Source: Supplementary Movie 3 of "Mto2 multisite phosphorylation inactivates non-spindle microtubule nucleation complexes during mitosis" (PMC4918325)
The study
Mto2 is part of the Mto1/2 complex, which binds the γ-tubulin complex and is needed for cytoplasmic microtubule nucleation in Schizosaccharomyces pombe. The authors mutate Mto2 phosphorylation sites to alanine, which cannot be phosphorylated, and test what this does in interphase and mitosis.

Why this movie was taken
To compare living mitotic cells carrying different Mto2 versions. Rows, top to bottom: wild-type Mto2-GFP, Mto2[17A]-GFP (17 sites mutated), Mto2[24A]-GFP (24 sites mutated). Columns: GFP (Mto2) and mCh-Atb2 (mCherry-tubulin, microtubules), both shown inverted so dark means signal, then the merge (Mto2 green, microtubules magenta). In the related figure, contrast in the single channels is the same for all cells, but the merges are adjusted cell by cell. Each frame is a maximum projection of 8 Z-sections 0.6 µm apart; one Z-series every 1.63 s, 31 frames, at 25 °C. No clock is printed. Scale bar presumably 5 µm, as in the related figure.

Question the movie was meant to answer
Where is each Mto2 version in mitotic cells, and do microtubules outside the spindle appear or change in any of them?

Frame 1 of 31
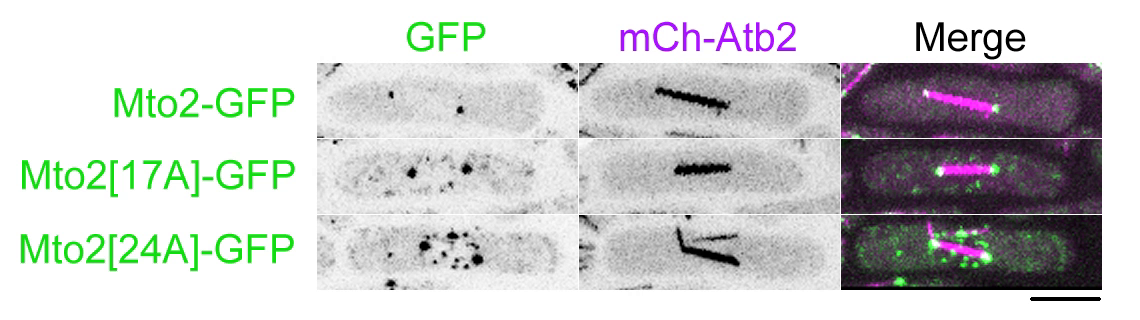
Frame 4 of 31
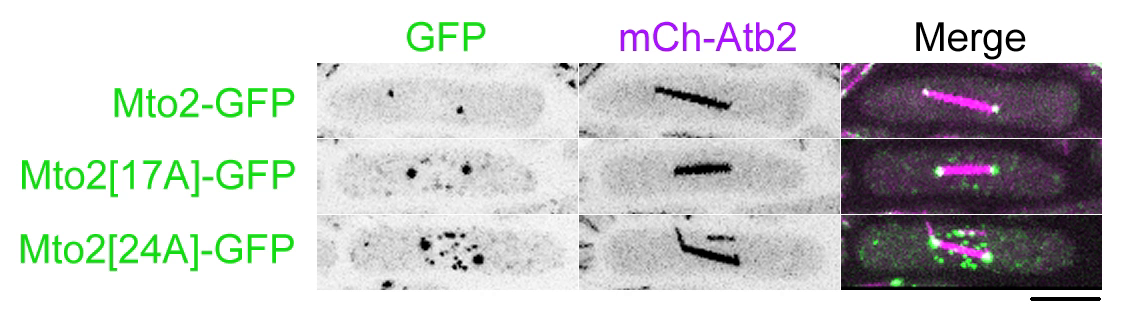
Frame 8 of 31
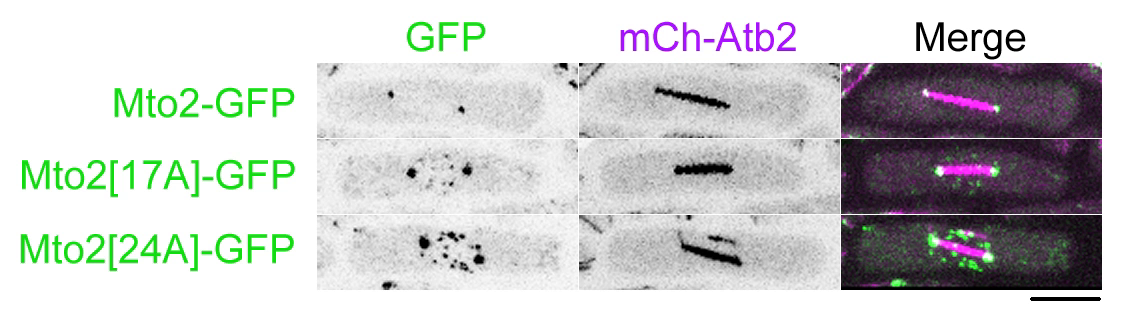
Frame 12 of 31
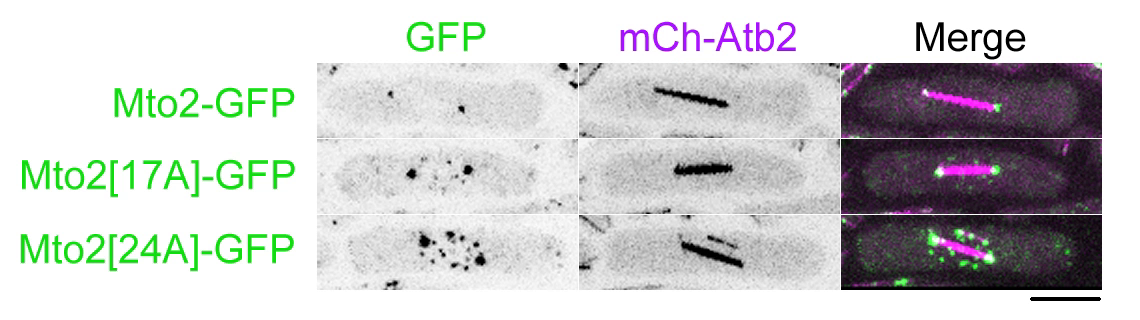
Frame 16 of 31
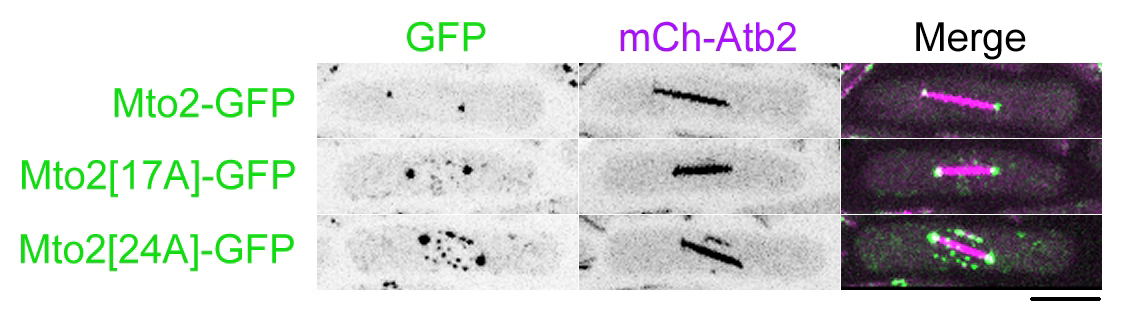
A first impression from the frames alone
The pole with the extra microtubule moves toward the cell side that microtubule reaches, so the spindle rotates as the microtubule is lost. Seen: the polar microtubule points steeply away from the spindle, and its tip lies close to the cell edge in projection. From about frame 4 to 16 this pole shifts roughly 0.4 µm toward that side, while the opposite pole moves much less. The spindle turns from about 15° to about 20° off the long axis and then stays there. The wild-type and Mto2[17A] spindles change angle by only about a degree. Over roughly frames 4-7 the tip stays near the edge while the pole approaches it. Established: shrinking or motor-held astral microtubules can pull spindle poles in other systems. Inference: an ectopic polar microtubule may exert force on this spindle, so a failure to silence Mto2 could affect spindle orientation. Against this, much of the movement happens while only a stub is visible, so passive nuclear rotation is a serious alternative. Distances are estimates by eye.

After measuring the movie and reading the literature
Spindle pole swings toward its extra microtubule's side
In the one mutant yeast cell filmed with an extra microtubule on one spindle end, that end moves about 0.4 micrometres toward the cell side the microtubule points to, but more than half of the movement comes after the microtubule has let go of the edge, so a pull by it is not shown.

The tests that would settle cause (many cells, 3D tracks, cutting the microtubule) cannot be run here, and the one timing test that could be run speaks against a simple pull. What is seen is one event: 1 of 1 Mto2[24A] cell, against none in 1 wild-type and 1 Mto2[17A] cell.

The first reader's observation holds. The pole with the projecting microtubule moves about 0.42 µm toward the side the microtubule points to, while the other pole moves mainly outward along the elongating spindle. The spindle turns about 6.5°, from 14.5° to 21°, between frames 1-3 and 17-20. Tubulin agrees, and tracking recovers imposed rotations to within 0.5°. Control poles moved at most 0.13 µm sideways in a comparable window. Cell profiles are still in tubulin; the noisier GFP profiles shift by up to 0.11 µm toward the same side, so the GFP displacement may be somewhat high, but a shift cannot rotate the spindle.

In frames 1-6 the tip lies on the projected cell edge while the pole approaches and the microtubule shortens, as expected if shrinkage drew the pole in. The tip then withdraws, and the microtubule is gone by frames 14-15. Only 39% of the shift is complete at frame 8. Pole speed is 1.03 ± 0.17 µm/min with the tip near the edge, 1.10 ± 0.09 with it withdrawn and 0.80 ± 0.17 with no visible microtubule. Contact-dependent pulling therefore does not explain most of the motion. In favour of the microtubule are the direction, the restriction to one pole, and the stop by frame 19.

A side bundle turns the same way at the same time but later returns alone. Envelope puncta cannot decide whether the whole nucleus rotates. In Movie 1, a wild-type-Mto2 cell with Mto1 kept off the poles changes spindle angle by 2.5-17° per 3-minute step with no polar microtubule visible, so turning does not require one. That rate is slower on average than here, and the sampling is coarse.

The paper does not describe the movement. Fig. 7a appears to begin near movie frame 14, after the polar microtubule is gone. Supp. Figs 6 and 7 and Fig. 1 show no angles. The Discussion says Mto2[24A] does not increase astral nucleation, so a link to the mutation is also open. The nearest opened paper credits astral microtubules with spindle positioning in fission yeast.

Conclusion: a real, modest rotation in one cell, with matching direction and poorly fitting timing; cause unknown.

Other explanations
1. The polar microtubule pulls its pole to the cell side (end-on shrinkage or motor): about 25%. For: in f1-6 the tip stays on the projected edge while the pole closes by about 0.15 µm and the microtubule shortens; direction, sidedness and end time fit. Against: about 60% of travel follows f8, when the tip has withdrawn, at unchanged speed. An unseen thin microtubule or side attachment could rescue it; neither is shown.

2. Rotation of the whole nucleus: about 10%. Envelope puncta give 3.0 ± 5.1° over f1-19 against 6.8° for the poles: undecided. One punctum about 10 px below the moving pole is detected at y = 36-38 in most of f3-14 while the pole climbs about 5 px; depth unknown.

3. The neighbouring cytoplasmic bundle drives the turn: about 7%. It turns the same way at the same time, -5° to +15-18° by f11-16; it then returns to about 0° while the spindle stays near 20°.

4. Artefact (drift, out-of-plane tilt seen in projection): about 3%. Two channels agree and tubulin cell profiles are stable; the GFP profile shift of 1.2-1.6 px goes against this but cannot rotate the spindle. Tilt is untestable here.

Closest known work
Nearest opened: PMC6468777 (opened by keyword), which states that fission yeast astral microtubules act in nuclear and spindle positioning. Same: polar microtubules affecting the spindle. Left as new: only the description of one Mto2[24A] pole moving toward the side its single polar microtubule reached; the force itself is not shown.

PMC4918325 (source, opened): same movie; rotation not described.

PMC6533735 (opened by keyword): microtubules pivot about fission yeast poles in spindle assembly; not rotation of a whole spindle.

PMC2989437 (opened by keyword): Mto1 at mitotic poles and anaphase astral microtubules; the passages read do not address orientation.

PMC10914512 (opened by keyword): MOR/Orb6 regulates cytoplasmic microtubule organizing centres through Mto2 phosphorylation; no hits for spindle orientation.

PMC6080947 (abstract only): budding yeast dynein moves spindles by capture-shrinkage and sliding, the proposed mechanism in another organism.

PMC8015250 (abstract only): microtubule-independent nuclear movement in fission yeast.

Older fission yeast work on spindle alignment is remembered but was not retrieved; it is a lead, not a test.

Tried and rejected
Rigid image registration of envelope puncta was too coarse (-4 to +2° for 24A, incoherent for 17A), and track fitting was inconclusive (3.0 ± 5.1°). Edge half-maximum positions scatter by 1-2 px and were replaced by profile matching, which finds no tubulin shift but a 1.2-1.6 px GFP shift. GFP along the distal polar microtubule is not above a control region, so there is no sign that it is decorated with Mto2 along its length. Movie 2 cannot test the claim.

